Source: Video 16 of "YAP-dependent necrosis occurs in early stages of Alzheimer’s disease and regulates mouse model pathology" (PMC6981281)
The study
The authors follow neurons in Alzheimer's mouse models, patient brain tissue and cultures of human iPSC-derived neurons. The cultured neurons are either normal or carry a genome-edited APP mutation (KM670/671NL, one or both copies) on the same genetic background. They test the roles of amyloid beta (Aβ), the endoplasmic reticulum (ER) and the transcriptional co-factor YAP.

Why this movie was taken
It belongs to a live-imaging set testing YAPdeltaC, a neuronal form of YAP delivered by an AAV virus six days before staining. From the order of the files, this is most likely the normal (no APP mutation) neurons after AAV-YAPdeltaC; the available legend is cut off, so this is not certain. Red: ER-Tracker, ER. Green: BTA1, intracellular Aβ. The grey image appears to be transmitted light. Single panel. The methods give ×60 magnification and one image every 30 min for 48 h; this file has 33 frames, no printed clock and no scale bar.

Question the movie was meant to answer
How do the ER signal, the Aβ signal and the cell bodies behave over time in these neurons?

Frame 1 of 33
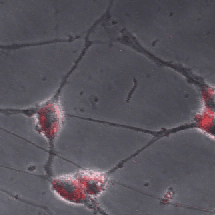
These human iPSC-derived neurons keep most of their ER in the cell body, wrapped around the nucleus, where it folds new membrane and secreted proteins, makes lipid and stores calcium; thinner ER normally extends into the neurites. APP is made in this ER and cut into Aβ along the secretory and endosomal route, so Aβ building up inside the cell could burden the same compartment; in APP-mutant iPSC-derived neurons, intracellular amyloid is reported to precede ER expansion and necrotic rupture (PMC8251586). YAPdeltaC, probably delivered here to neurons without the APP mutation, is a co-factor that supports TEAD-driven survival transcription. The experiment asks whether the ER stays compact or swells, whether BTA1-labelled Aβ accumulates, and whether the cell bodies hold together.

At the start the neurons look intact. ER-Tracker fills the cytoplasm of each soma and leaves a darker centre, most likely the nucleus, with no ER-lined vacuole or ballooned cell body. The somata are smooth and phase-bright at their edges, two of them pressed together in a pair, and taut, continuous neurites link them into a network. The neurites carry almost no ER-Tracker signal, probably because their ER is too sparse to detect here. BTA1 is not evident in any soma, so intracellular Aβ is below detection at this display setting, which does not prove it absent. A small labelled speck beside a thin neurite is probably cell debris on the substrate rather than part of that neurite.

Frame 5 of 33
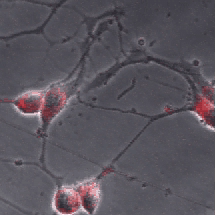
These neurons are remodelling their network rather than failing. A motile soma enters beside the left-hand neuron and settles against it, trailing a process that carries ER-Tracker, so ER in this neurite is dense enough to detect, unlike in most of the others. The thick neurite of the right-hand neuron spreads a flat veil along its shaft, and from there a broad branch advances toward the new pair. This looks like growth-cone behaviour, which in neurons generally is driven by actin protrusion with microtubules following behind.

Meanwhile the left-hand neuron makes an excursion, sliding about one soma width away from the thin neurite that linked it to the right-hand neuron and then returning. The neurite tip stays nearly still as the soma leaves it, drawing out only fine strands, and shortens a little once the soma is back. The contact is therefore lost mainly because the cell body moves; the long shaft persists, so this is probably local loss of adhesion, not degeneration.

Small ER-labelled bodies now lie near neurites. They could be transported ER, varicosities or shed fragments. The somata round slightly, but ER still surrounds the darker centres without ballooning, and BTA1 remains undetected.

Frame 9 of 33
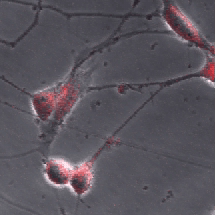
The neurons are moving their cell bodies along the network, and the moves are reversible. One soma of the left-hand pair glides away from its partner while a thick process still joins them, then returns and presses against it. This resembles somal translocation, generally driven by actomyosin and microtubule forces (PMC7490296). On return both somata spread flat, and a broad veil extends toward the lower pair; ER-Tracker turns patchier in the spreading soma, probably because the cell is thinner rather than because ER is lost. The lower pair creeps toward them while debris stays roughly in place, so neurite tension may be pulling it. On the right, an elongated soma slides partly away from its neighbour, carrying its ER along.

The thin neurite that had lost contact reconnects as the gliding soma moves onto it, supporting local detachment over degeneration. The broad branch did not keep advancing as I suggested; it withdrew or merged into a bundle. No soma balloons, and BTA1 remains undetected.

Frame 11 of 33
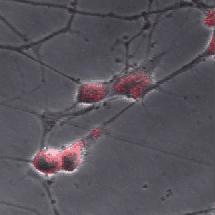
The upper pair of neurons migrates along the network toward the right-hand neurons, one soma after the other. The front soma goes first, stretching along the thick neurite; its partner catches up later, and a gap opens between them with processes still joining the two. Nearby debris stays put, so the cells themselves move. The front soma now sits where the thick and thin neurites branch, so the reconnected neurite probably serves as a track, a towing cable under tension, or both. Upper neurites shift the same way, consistent with shared tension. Behind the pair, the broad veil thins into narrow trailing processes with a small web at their branch point, as adherent cytoplasm does when a soma leaves.

The lower neurons round up together, and ER gathers opposite the nuclei and into the base of the process, probably polarising that side, although phase-bright edges exaggerate its brightness. ER in the migrating somata remains dispersed, without vacuoles or ballooning, and BTA1 is still undetected.

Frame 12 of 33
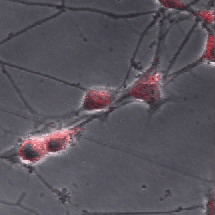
The neurons are pulling their network into straighter, bundled lines. The lower pair shifts sideways onto the line of the upper pair while nearby debris stays put. The slack processes and web left between the pairs collapse into a bundle linking the lower pair to the front soma. Adhesion between neurite shafts would explain this zippering, while tension keeps the bundle straight; in cultured olfactory axons tension itself opposes zippering (PMC5478281), so slack strands like these should zip most easily.

The ER-labelled swelling in the lower pair's process draws closer to its soma as that process shortens, so it is probably ER in a varicosity moving with the cell rather than a shed fragment. The pair did not advance along this ER-rich process, which weakens my polarity idea. A neurite below them, previously running out of view, now ends in a clump, probably a retracting tip.

The front soma becomes triangular and extends a short veil, anchored by neurites fanning toward the right-hand cluster, as its partner follows slightly. ER still surrounds the lower pair's nuclei without vacuoles or ballooning, and BTA1 remains undetected.

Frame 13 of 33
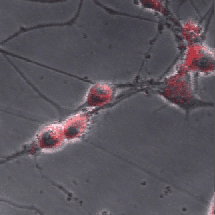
The neurons are drawing together into one cluster, their somata converging from both ends of the chain. The front soma travels the last gap to the right-hand neurons and docks against one, while that group shifts toward it; nearby debris barely moves. Mutual pull through shared neurites, plus each soma's own actomyosin, would explain this. Bundled processes still join the front soma to its rounded, slower partner.

The lower pair advances with its ER-rich side leading and nearly closes on that partner. I discounted the polarity idea too soon, although towing by the bundle fits equally well. An ER-labelled spot now sits at the base of the trailing process, perhaps ER lagging behind. The neurite below thins, and its terminal clump separates into beads, suggesting stretching or local breakdown.

Fewer strands now fan from the junction to the upper cells, and the remaining one looks beaded, from tension or early damage. Somatic ER shows no clear ballooning, and BTA1 remains undetected.

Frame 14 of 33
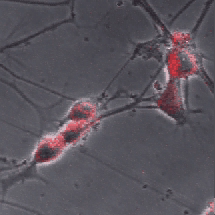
The neurons are sorting into two clusters rather than the single one I described last time. The rounded partner reverses, moving back along the bundle until it presses against the lower pair, while the pair itself slips slightly backward. The three now form a tight file, and the gap to the triangular soma widens. Adhesion between somata, with tension from the trailing neurites, probably outcompetes the pull from the right. The bundle stays intact and straightens into a thick cable, with ER-Tracker streaking into its base.

The right-hand group compacts under its upper neurites, and its triangular soma narrows as if stretched. The beaded strand appears to survive as a straighter cable ending in a ruffled web, which favours remodelling over damage. Behind the trio, the clump-tipped neurite is no longer visible, while a flat, branched veil spreads from the trailing process, probably renewed protrusion.

A small, rounded, ER-labelled body beside the triangular soma may be a shed fragment. ER still surrounds the nuclei without ballooning, and BTA1 remains undetected.

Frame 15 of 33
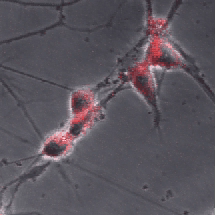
The two clusters are drawing together again, so the sorting I described last time looks like a pause in a tug-of-war rather than a settled outcome. The right-hand group does most of the moving: its somata and upper neurites shift toward the trio while nearby debris stays put. The trio advances less. The cable between them shortens and thickens, as expected if neurites contract or their slack is bundled, probably by actomyosin.

The triangular soma pulls up against its neighbour and becomes spindle-shaped, leaving a tapered process where its blunt free end had been, probably a trailing or newly anchored process. Its nucleus now stands out within the ER. The small ER-labelled body moves with this soma, so it is probably attached rather than loose debris. The ruffled web collapses into a beaded strand, and the trio's trailing veil condenses into a forked process, both consistent with rising tension.

ER bends with the somata without ballooning, and BTA1 remains undetected.

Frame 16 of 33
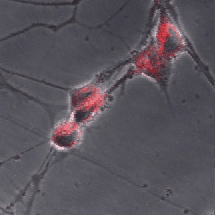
The whole chain of neurons now moves toward the upper neurites, so the right-hand group has reversed its advance on the trio. Its nucleated soma and the formerly spindle-shaped soma travel that way while nearby debris stays put, and the ER-labelled patch above them has largely left view. The trio follows at a nearly constant gap, consistent with towing through the cable, though each soma may also be driving its own movement.

The front two somata of the trio press together, while the rear one rounds up behind a narrow waist. Their ER lies mostly ahead of the nuclei, which again fits a leading-side polarity but does not show that ER drives the movement. The forked trailing process draws out into long strands, and a side neurite bends near the trio, probably from uneven tension and anchorage.

The spindle-shaped soma broadens against its neighbour, its tapered process shortens, and the beaded strand joins a straighter bundle. There is no clear ER ballooning, and BTA1 remains undetected.

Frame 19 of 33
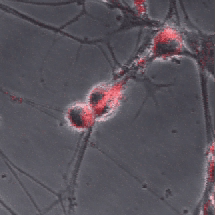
The right-hand group of neurons is coming apart while the trio catches up with the one soma left behind. The spindle-shaped soma slips past its nucleated neighbour and elongates along the right-hand neurite, its ER-Tracker signal dimming as it flattens; a faint ER-labelled patch still just beyond the nucleated soma, at the edge of view, is most likely this cell. The brighter ER-labelled somata much farther along that neurite are probably new arrivals. The nucleated soma shifts back slightly and rounds up, so the chain is no longer moving as one at a constant gap.

The trio's advance comes mostly late, as the cable first splays into several strands and then rebundles shorter and thicker, consistent with zippering and traction. Its somata compact and the rear waist closes. ER in the front two forms a wedge running into the cable base, with nuclei behind, strengthening the leading-side polarity. ER-labelled bodies now sit on the cable, probably varicosities or attached fragments, and a star-shaped process beside it suggests a growth cone exploring.

ER shows no ballooning, and BTA1 remains undetected.

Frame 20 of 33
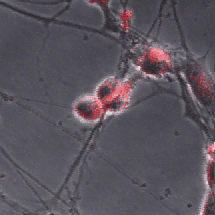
The two groups of neurons are pulling together again, and the nucleated soma does most of the travelling. It moves toward the trio while the trio advances less and nearby debris stays put, so the cable between them shrinks to a short ER-filled neck. ER-labelled neighbours above and to the right shift the same way, suggesting that tension is shared across the network, probably through actomyosin contraction and neurite zippering. The strands beside the cable collapse into a granular bundle, while the thick upper neurite straightens.

The star-shaped process is replaced by a smooth, branched strand linking the trio to the right-hand neurite, as expected if an exploring growth cone made contact and tightened.

The nucleated soma travels with its nucleus in front and its ER behind, so the leading-side polarity I strengthened earlier fits the trio but is not a general rule. ER position probably reflects cell shape and attachments as much as direction. No soma balloons, and BTA1 remains undetected.

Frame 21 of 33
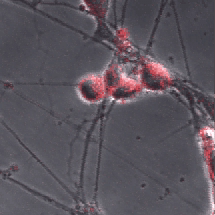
The neurons have closed the gap and now form one cluster, so the two-group sorting was temporary. The trio and the nucleated soma move toward each other by similar amounts while some nearby debris stays put. The ER-filled neck disappears as the front soma meets the nucleated one. The ER-labelled bodies on the upper neurites descend toward the same junction, and the lower right-hand soma moves up its neurite, consistent with shared contraction and soma-to-soma adhesion.

The trio's nuclei lie mostly outward, with ER toward the junction, whereas the nucleated soma keeps its ER behind it; this again suggests that attachments and packing shape ER position. Behind the trio, the trailing bundle splits into separate strands, one of them slack and wavy. The smooth branched strand no longer reaches the trio, so the contact I inferred was probably transient.

The granular junction contains pale, ER-edged spots, perhaps compressed neurites or fragments. No soma clearly balloons, and BTA1 remains undetected.

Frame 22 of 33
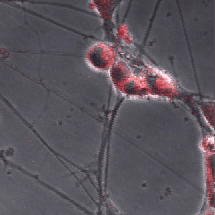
The neurons keep packing together, now by rearranging within the cluster. The outermost soma of the trio does most of the moving, climbing round its neighbours toward the upper process while nearby debris stays put. The thin neurite attached to it shifts the same way along with its distant ER-labelled body, so this strand is being carried or is helping to pull. The other two somata and the nucleated one press into a file with a smooth, arched outer edge, as expected when adhesion and shared tension round off a group.

The trailing strands, including the slack one, rezip into a straighter bundle, as adhesion between shafts would produce, and their far junction shifts with it. The upper soma's broad base narrows into a process, consistent with tension. The ER-labelled bodies that had come down the upper neurites stop just above the granular junction as a compact two-lobed body, perhaps a cell fragment or small cell riding on the strands.

The climbing soma still holds its nucleus outward and ER inward, which favours attachment over travel direction in setting ER position. No soma clearly balloons, and BTA1 remains undetected.

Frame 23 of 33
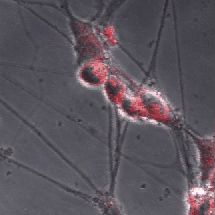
The whole cluster now reverses and moves back toward its trailing strands, as one file rather than as separate somata. All four shift by similar amounts while nearby debris stays put, and the upper soma and the ER-labelled cells on the right-hand neurite travel the same way, some of them further. That coordination points to tension shared across the network, with adhesion holding the file together, although each soma's own actomyosin may contribute.

The upper soma slides down its process and presses against the climbing soma, so the neighbour came most of the way to that contact. Its ER-Tracker signal is dim and patchy, probably because the cell is broad and flat. The granular junction is drawn out along the file, favouring compressed neurites over loose fragments, while the trailing bundle shortens and splays into separate strands.

The climbing soma keeps its nucleus outward despite changing course, again favouring attachment. A pale, ER-poor area in the nucleated soma is probably its nucleus; it is not clear ballooning. BTA1 remains undetected.

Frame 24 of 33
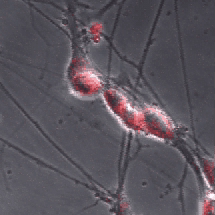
The cluster keeps moving back toward its trailing strands, but the file is splitting into a pair and a trio. The upper soma slides furthest, leaving a thick process almost free of ER-Tracker signal, and packs against the climbing soma. That soma shifts outward as well as backward, so a narrow waist opens between it and the other three, which move together while nearby debris stays put. Its adhesion to the new partner, and the pull of the two cells' processes, probably now compete with its attachment to the file.

As the upper soma narrows, its ER-Tracker signal looks more concentrated, in keeping with my view that it was dim because the cell was flat. The two-lobed ER-labelled body does not follow the somata; it shifts with a nearby strand, so it is probably attached there.

The trailing strands rezip and shorten, as expected if shaft adhesion wins when the approaching somata slacken them, and the right-hand neurites gather into a curved cable. The nucleated soma's pale area persists without enlarging clearly, favouring a nucleus over ER ballooning. BTA1 remains undetected.

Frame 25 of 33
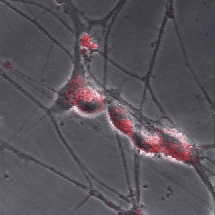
The neurons keep travelling toward their trailing strands, and tension now reshapes the file. Pair and trio move together while nearby debris barely shifts, so the split I described has stalled at a narrow neck. The trio stretches instead: a waist forms between the soma next to the pair, which brings up the rear of the trio, and the other two, and the two trailing strands now meet the file at separate points, probably pulling on different somata. The right-hand ER-labelled cells have left view, so they may be towing the chain.

The upper soma spreads a thin veil that reaches the left-hand neurite, now kinked toward the cell. Adhesion followed by actomyosin pull would explain this, and flattening again makes its ER-Tracker signal patchy. The two-lobed body becomes irregular and shifts in the pair's direction beside the thick process, so it is probably partly carried by these cells, contrary to my last note.

The climbing soma's dark outer crescent fits its displaced nucleus, with ER packed on the opposite side, better than a new vacuole. No soma clearly balloons, and BTA1 remains undetected.

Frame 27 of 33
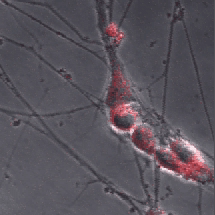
The file of neurons closes up again as it travels on, because its rear pair now moves fastest. The gap between pair and trio first widens, then closes when the pair catches up and docks, while nearby debris stays put. Adhesion at the neck plus stored tension, probably actomyosin-driven, would explain this stretch and recoil.

The upper soma gives up its veil and becomes a narrow cone, its ER drawn into the base of the thick process. The kinked left-hand neurite comes free and straightens, as a tensed strand does on release. Other neurites stay attached and are towed along with an ER-labelled body, and the two-lobed body shifts sideways with the thick process.

In the trio, the soma next to the pair rounds up and its ER spreads more evenly; the other two overlap, ER massed toward the far end. The climbing soma's dark zone changes from a crescent to an ER-rimmed disc without clearly gaining area. This is probably its nucleus turned into view, but a vacuole cannot be excluded. BTA1 remains undetected.

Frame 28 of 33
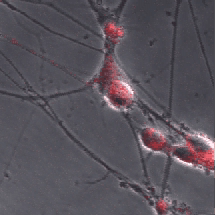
The file of neurons breaks at its weakest neck, so the docking in my last note was temporary. The rear pair reverses and climbs toward the two-lobed body, which hardly moves, while the trio shifts the opposite way and less far; nearby debris stays put. Opposing neurite tension, probably with each soma's own actomyosin, now seems to exceed soma-to-soma adhesion. The granular junction straightens into a dark bundle spanning the gap, supporting stretched neurites over loose fragments. Within the trio, the soma nearest the pair also lags, tethered to its neighbour by a thin neck that contains ER.

The climbing soma's dark disc shrinks to a small patch as ER covers most of the cell, so a turning nucleus fits better than an enlarging vacuole. The upper soma extends an ER-labelled foot to a left-hand neurite now carrying beaded ER-Tracker signal. ER may be entering that neurite, or an ER-rich process may have joined it. No soma clearly balloons, and BTA1 remains undetected.

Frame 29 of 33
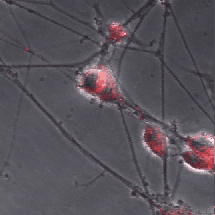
The rear pair of neurons packs into one compact, wedge-shaped mass as the file breaks up further. The climbing soma keeps moving away from the trio, while the upper soma's cone collapses toward it, leaving a thin process that is nearly free of ER-Tracker. The horizontal left-hand neurite shifts with them while nearby debris stays put, so adhesion and neurite tension are probably compacting the pair.

In the trio, the lagging soma loses its ER-containing neck to its neighbours and elongates along the neurite below it, probably held by that attachment while the other two edge away. The bundle to the pair persists and now carries ER-labelled beads, perhaps varicosities or material left behind by the retreating pair.

The upper soma's ER-labelled foot and most beads on the left-hand neurite disappear, so any ER extension there was transient. The pair shows a large ER-rimmed dark disc and a smaller dark patch, probably one nucleus per cell, though overlap hides which is which and a vacuole cannot be excluded. BTA1 remains undetected.

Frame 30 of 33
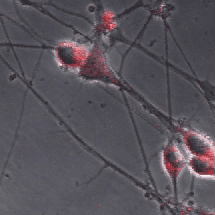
The rear pair of neurons retreats from the trio by a little more than a soma diameter and loosens from its wedge as it goes, so the compaction in my last note was brief. One soma rounds up and draws out along the horizontal left-hand neurite, which shifts with it, while nearby debris stays put. The other travels the same way but remains slung between the upper process and the bundle and spreads into a flat triangle, probably stretched by its attachments. Its ER-Tracker becomes dim and even, as expected if the same ER occupies a thinner cell. The two-lobed body also shifts away from the trio.

At the other end, the lagging soma catches up with its two partners, moving opposite to the pair, and its lower neurite moves too, so that attachment did not hold it back. Its ER tapers into the neurite's base. The bundle lengthens and loses most ER-labelled beads, consistent with transient material on a stretched link.

The rounded soma's dark disc looks larger, but similar ER-rimmed discs now show in all three trio somata, favouring nuclei over vacuoles. BTA1 remains undetected.

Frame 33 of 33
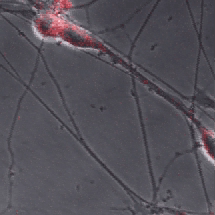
The two neuron groups end the movie pulling apart, still linked by one long bundle. The rear pair retreats toward the upper neurites and the two-lobed body, while the trio drifts the other way until only one soma remains partly in view; nearby debris stays put. The bundle lengthens without breaking and again carries small ER-labelled spots, probably varicosities or ER stretched along it.

The flat triangular soma draws into a spindle along the bundle, as expected under axial tension. Its ER-Tracker signal strengthens and a dark oval nucleus appears within it, supporting thinning over ER loss. The rounded soma's dark disc shrinks as ER covers more of the cell, so a turning nucleus now fits better than an enlarging vacuole.

Over the movie these neurons repeatedly moved, docked and separated without clear ER ballooning or somatic breakdown, and BTA1 was never detected. That fits intact cells, but several left view, and this movie alone cannot credit YAPdeltaC.

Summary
These human iPSC-derived neurons keep most ER around the nucleus, where APP and other secretory proteins are made. Their somata are mobile, linked by neurites that seem to act as tracks and tension cables, probably powered by actomyosin. Times assume one frame per 30 min; if these 33 frames instead span the full 48-h recording, each interval is 1.5 h and all times are three times longer.

At the start, separate somata and a touching pair sit in a taut network. By about 6 h (frame 13) they form a chain converging on the right-hand group. After a tug-of-war of reversals, a trio lies one short, ER-filled neck from the nucleated soma at 9.5 h (frame 20), and they join by 10 h. At 12 h (frame 25) the neurons form a file travelling toward its trailing strands, with narrow necks. The file breaks at about 13.5 h (frame 28), and by 16 h (frame 33) two groups pull apart along one long bundle. ER changes shape with the somata throughout.

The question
The movie answers this partly. The ER signal stays around the nuclei and redistributes as somata round, stretch or flatten, without clear ballooning (frames 1, 13, 20, 25, 33). Dark, ER-rimmed areas are probably nuclei; those in the rear pair shrank, enlarged and shrank again (frames 27–33), but without a nuclear marker a vacuole is not excluded. BTA1 was never detected, which means Aβ below this display's detection, not proven absence. The somata that could be followed did not visibly break down, though several left view.

Other movies of the set show what the alternative looks like: in the untreated homozygous mutant (Movie 9), and in two later files that are probably mutants given YAPdeltaC (Movies 17 and 18), BTA1 is bright and a pale, ER-poor blister bulges from a soma. Neither appears here, although display scaling may differ between files. Untreated normal neurons (Movie 7) also show almost no BTA1 and no such blister, so their absence here cannot be credited to YAPdeltaC; the condition itself is inferred.

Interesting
1. Somata dock, separate and reverse along shared neurites while debris stays nearly still (frames 13, 20, 25, 33). Neurite tension may compete with adhesion between somata, as it does between axon shafts in olfactory cultures (PMC5478281). I am confident of the movement, moderately of the mechanism. Laser-cutting the cable should cause recoil. Blebbistatin, which blocks nuclear translocation in migrating interneurons (PMC7490296), should slow the movement, but it did not visibly change axon tension in those olfactory cultures, so it would not by itself separate cable tension from each soma's own motor.

2. ER is displaced to one side of the nucleus, but not always the leading side: the trio led with ER, the nucleated soma with its nucleus (frames 19–20). Attachments may set this polarity. My confidence is moderate. Labelled nuclei, centrosomes and microtubules, tracked through reversals or on micropatterned adhesions, would test it.

3. Small ER-labelled spots appear on the bundle, mostly vanish and reappear as it lengthens (frames 29, 30, 33). Stretching may draw ER into neurites, or the spots may be varicosities or fragments. My confidence is low. Faster imaging of a genetically encoded ER marker with a membrane label, plus photobleaching to test continuity with somatic ER, would distinguish these.

